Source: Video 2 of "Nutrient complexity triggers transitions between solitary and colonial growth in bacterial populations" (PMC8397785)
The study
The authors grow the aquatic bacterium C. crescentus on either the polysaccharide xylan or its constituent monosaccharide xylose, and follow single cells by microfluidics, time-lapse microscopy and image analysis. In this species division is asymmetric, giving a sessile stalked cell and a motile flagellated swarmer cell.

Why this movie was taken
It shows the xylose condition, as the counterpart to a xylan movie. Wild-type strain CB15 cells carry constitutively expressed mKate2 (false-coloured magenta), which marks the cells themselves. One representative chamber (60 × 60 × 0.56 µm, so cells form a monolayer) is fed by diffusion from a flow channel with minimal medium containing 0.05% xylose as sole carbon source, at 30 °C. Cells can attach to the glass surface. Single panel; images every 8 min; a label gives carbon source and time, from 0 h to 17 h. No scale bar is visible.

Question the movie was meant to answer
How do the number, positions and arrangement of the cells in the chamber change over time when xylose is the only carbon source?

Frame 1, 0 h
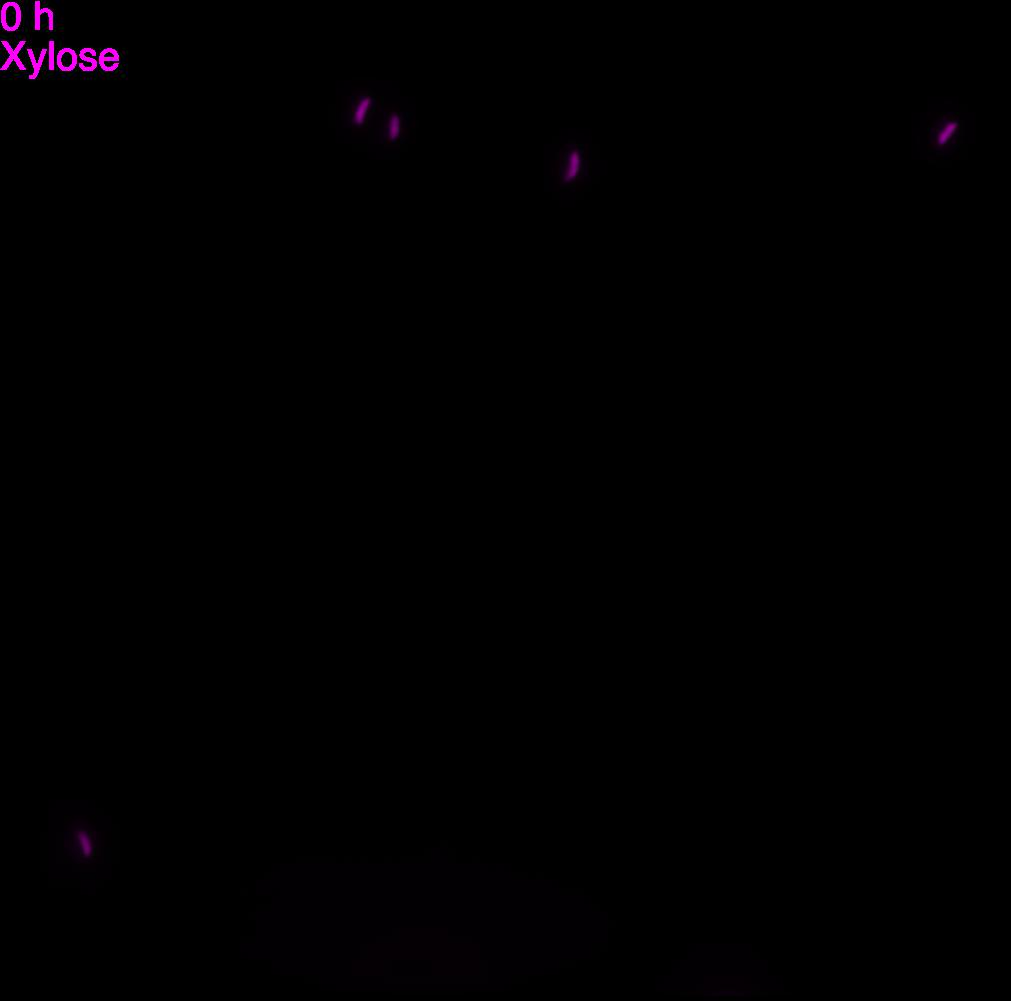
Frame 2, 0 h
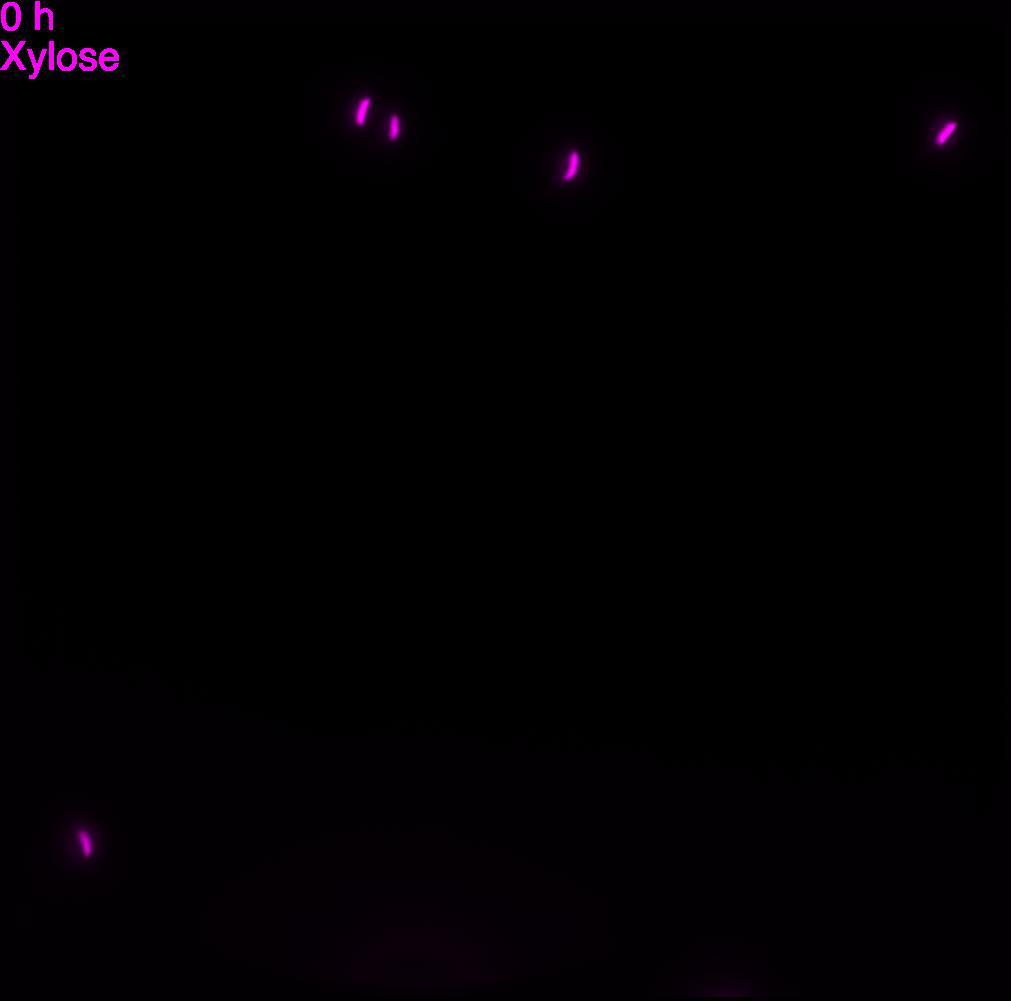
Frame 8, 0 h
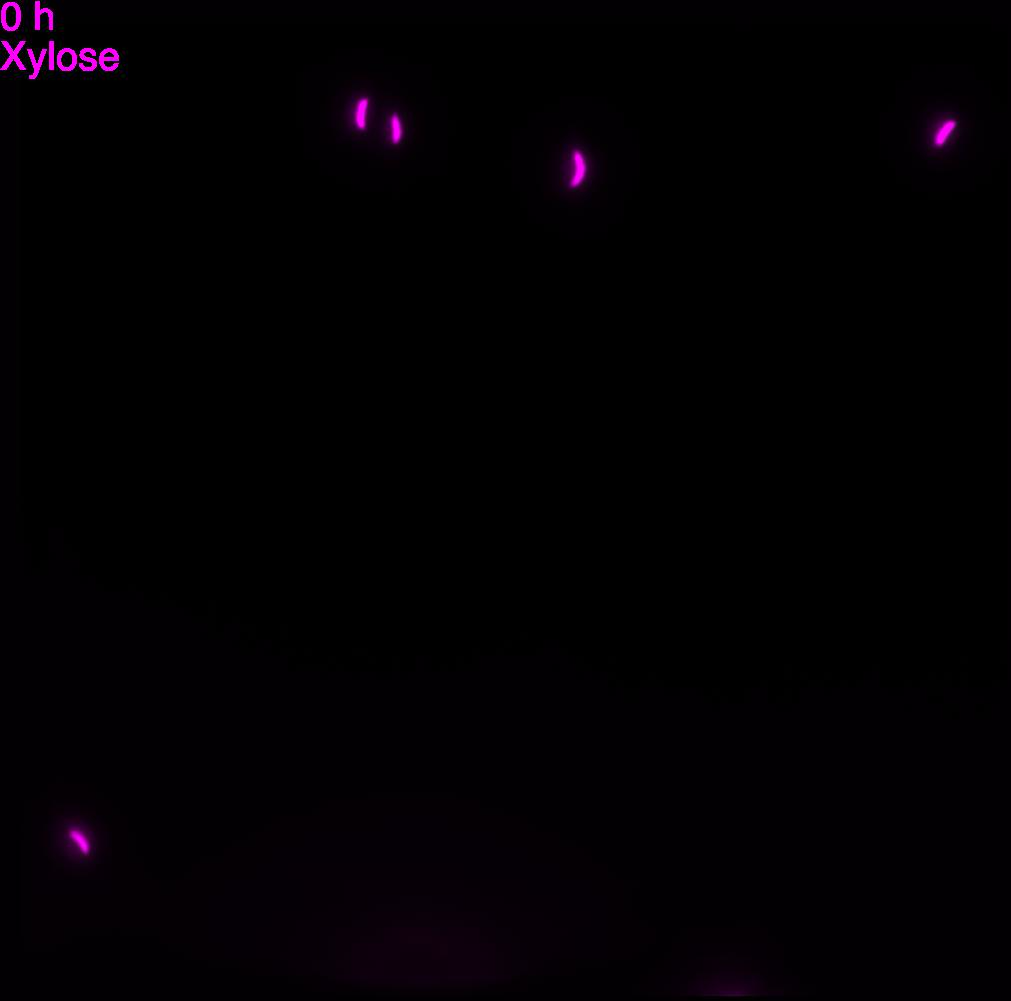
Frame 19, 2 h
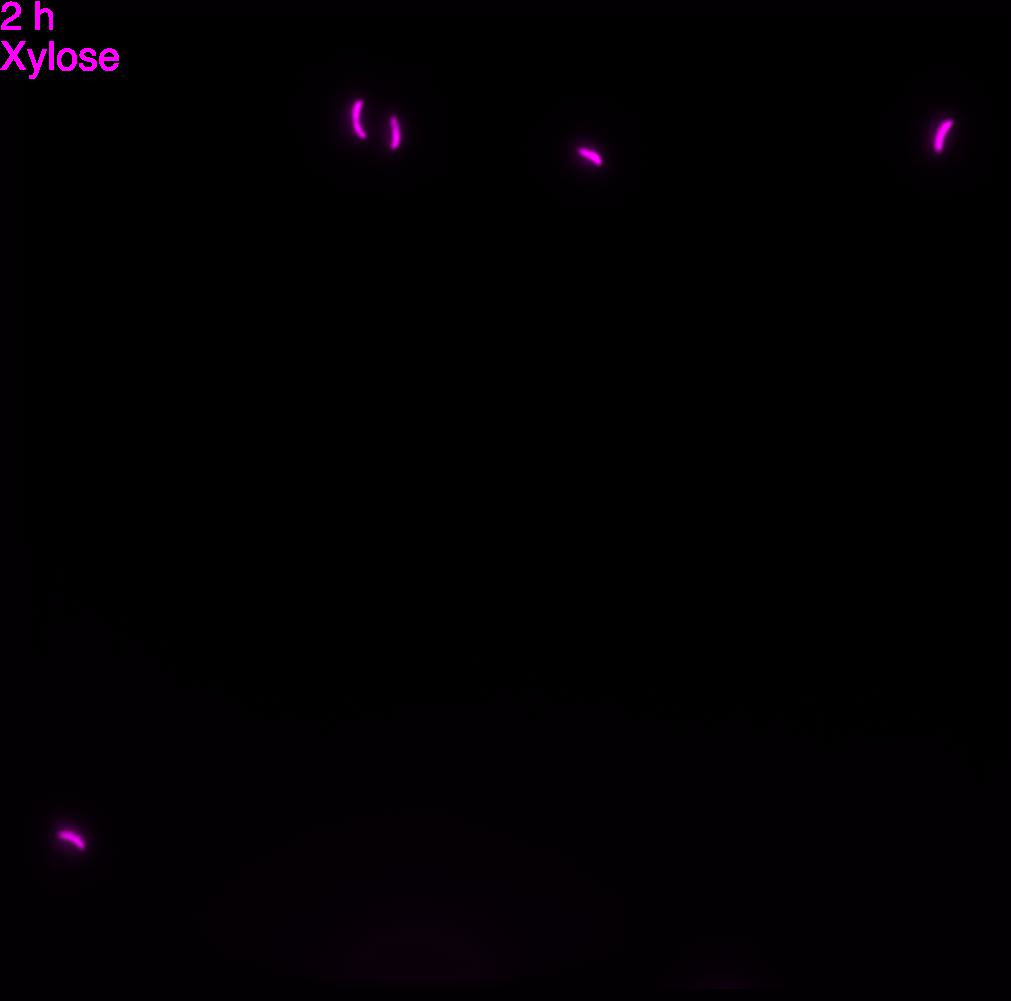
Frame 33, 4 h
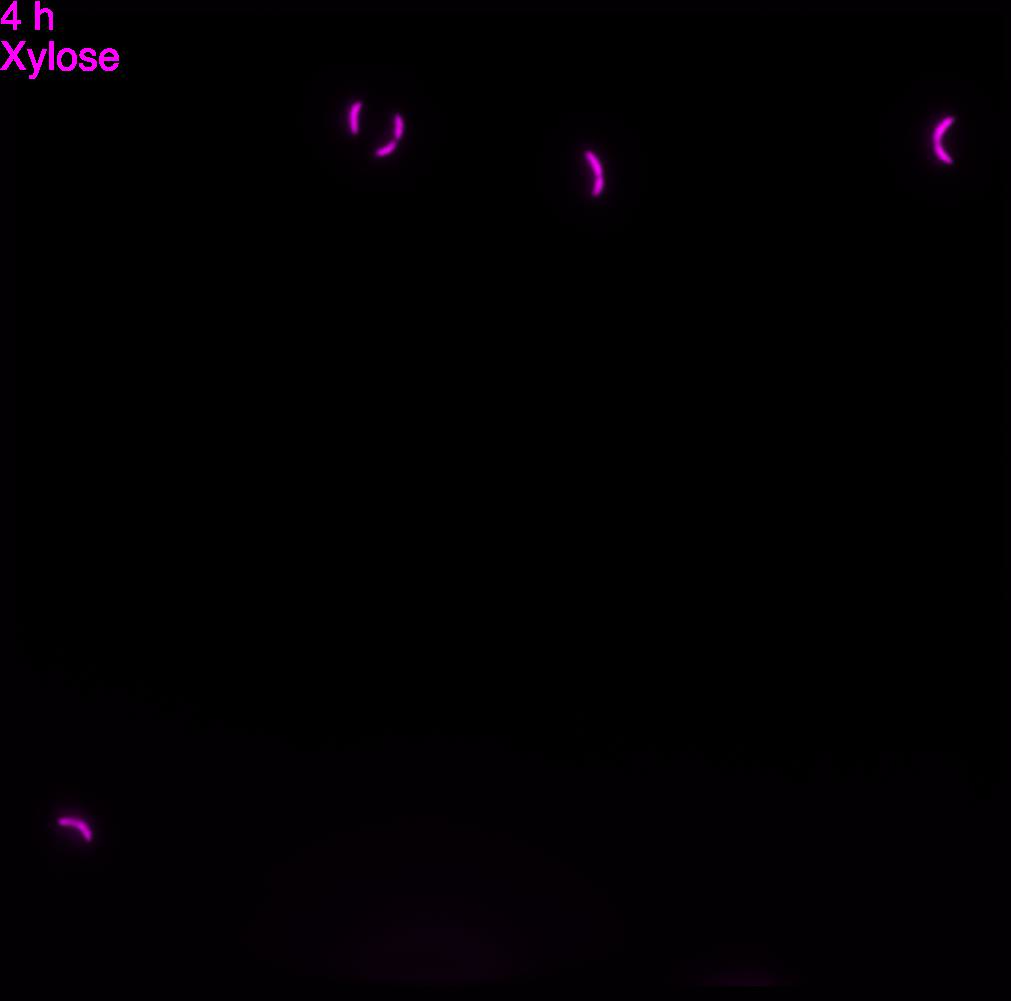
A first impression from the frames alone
Each founder body creeps slowly in the direction away from its own anchored pole, as a lengthening stalk would push it. The drift directions are not random relative to the cells. The near solitary cell is held at its upper-left pole and moves down and right. The nearer distant cell is held at its upper-right end and moves mainly left. The outer pair member is held at its top and moves left and slightly down. The inner member is held at its top and moves right and down. The swinging distant cell is held at its lower pole and moves steadily up, by about 4 µm in 17 h. In each case the body moves roughly from the held pole toward the free pole. Caulobacter stalks are known to elongate from the cell body, which would push the body off a fixed holdfast in this direction. Holdfast slippage or stage drift would not be expected to follow each cell's own polarity. No stalk is resolved. Positions were read from small panels, and orientations change during the movie, so agreement in five cells is suggestive only.

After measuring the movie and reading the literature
Attached bacteria creep roughly toward their free ends
In one 17-hour movie, all five attached Caulobacter lineages shifted by 2-4 micrometres, each roughly toward its free end as a growing stalk might push it, but only one of the five fits a growing stalk well, no stalk is visible, and a cell in another movie moved the opposite way.

What could not be tested comes first. No stalk or holdfast is labelled, the NA1000 control could not be tracked, and neither of two solitary cells inspected in Supplementary Video 10 supports the idea: a newly settled one moves backward, toward its held pole, and an older one barely moves.

Caulobacter mother cells stick by a holdfast at the old pole, usually through a stalk. If the stalk lengthens while its tip stays fixed, the body should creep toward its free pole. In the main movie the held poles of 5 of 5 attached lineages move 1.6-4.4 µm in 17 h, well above frame-to-frame steps of 1-1.5 px. The displayed directions are not reliable alone: two out-of-focus glows both slide by about (+37,-13) px, some 2.5 µm. Yet the close pair separates from 2.1 to 5.2 µm and the lowest cell approaches the upper cells by 4-6 µm, which rigid shift plus rotation cannot explain.

All five end on the free-pole side of their local axis, at 26-50° as shown; only the lowest cell is tight, at 3°, after drift correction. With any common shift allowed, motion along each axis at 0.16 µm/h explains 85% of relative movement; 2 of 120 axis reassignments do as well. Both halves agree. Against this, the middle third shows nothing (p 0.22), dropping a cell weakens p to 0.042-0.083, the fitted common shift differs from the glow shift, and four cells have sideways components of 22-48 px. Steady slippage fits as well or better in at least four lineages, and only one shows a lever arm when the body swings. The lowest cell, the best case, also jumps at frames 87-91.

One drift-proof case agrees: the empty centre of the one rosette measured in Video 10 opens from 12 to 22 px in 7 h, 0.09 µm/h at four thresholds. Stalks meeting at a common holdfast would do this; crowding might too. Video 12 cannot discriminate.

The parts of the source paper read treat these cells as stationary; the image of Supplementary Fig. 4 was not opened. Stalk growth at 0.28 µm/h under phosphate starvation and the idea that stalks carry bodies away from their attachment are in print, as is an observation that long stalks kept their length on rich pads. What remains new is the measured creep itself, in five lineages and one rosette.

Verdict: creep is seen; its link to polarity is suggestive; stalk elongation is the leading but untested cause, about 45%. A stalk or holdfast label beside fixed beads would settle it.

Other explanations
Registration or stage drift: certainly contributes (two glows; alignment used fluorescence images only), but cannot change distances between cells; as sole cause under 3%. 
Holdfast or pole slippage under growth or friction forces: best or equal fit in at least 4 of 5 lineages; has to be growth-driven to follow polarity. About 27%. 
Neighbour pushing: plausible for outer-inner and for the rosette; does not explain the isolated mid, right and low cells. About 10% as main cause. 
Body swinging, detachment or re-seating: low cell jumps and defocuses at frames 87-91. About 7% as main cause. 
Chance agreement: five cells, four of broadly similar polarity, hypothesis chosen after viewing; about 10%.

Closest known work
Nearest opened: PMC6373972 (passages): stalk grows at the old pole, 0.28 ± 0.03 µm/h under phosphate starvation. Same: polar stalk growth of a similar order of rate. Differs: starved cells, no creep of attached dividing cells in the passages read. 
PMC5590869 (opened, passages): proposes that a stalk carries the body away from its attachment point into better flow. Same: the concept. Differs, and partly against us: cells with long stalks followed for 8 h on rich pads appeared to maintain stalk length. 
PMC3737751 (Klein et al. 2013): could not be opened; title only. PMC3689610: abstract only, holdfast spreading. 
What is left as new: only the measured creep of 5 attached lineages and of 1 opening rosette. Five searches in a limited collection found no such measurement; this is not proof of absence.

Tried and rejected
Absolute directions as shown: contaminated by common drift. Padding edges as fixed mark: follow crop window and codec blocks. Whole-body chord as axis: weaker agreement than local axis. Growing collinear stalk per lineage: does not beat slip except in low after correction. Video 12: same-polarity cells, no fixed mark. NA1000 floor: no tracks returned, so it says nothing. Middle-third test: null. Solitary cells in Video 10: judged by eye from crops, one against, one null. First segmentation failed and was replaced. Tests needed but not possible here: stalk/holdfast label, stalkless strain, fixed beads.

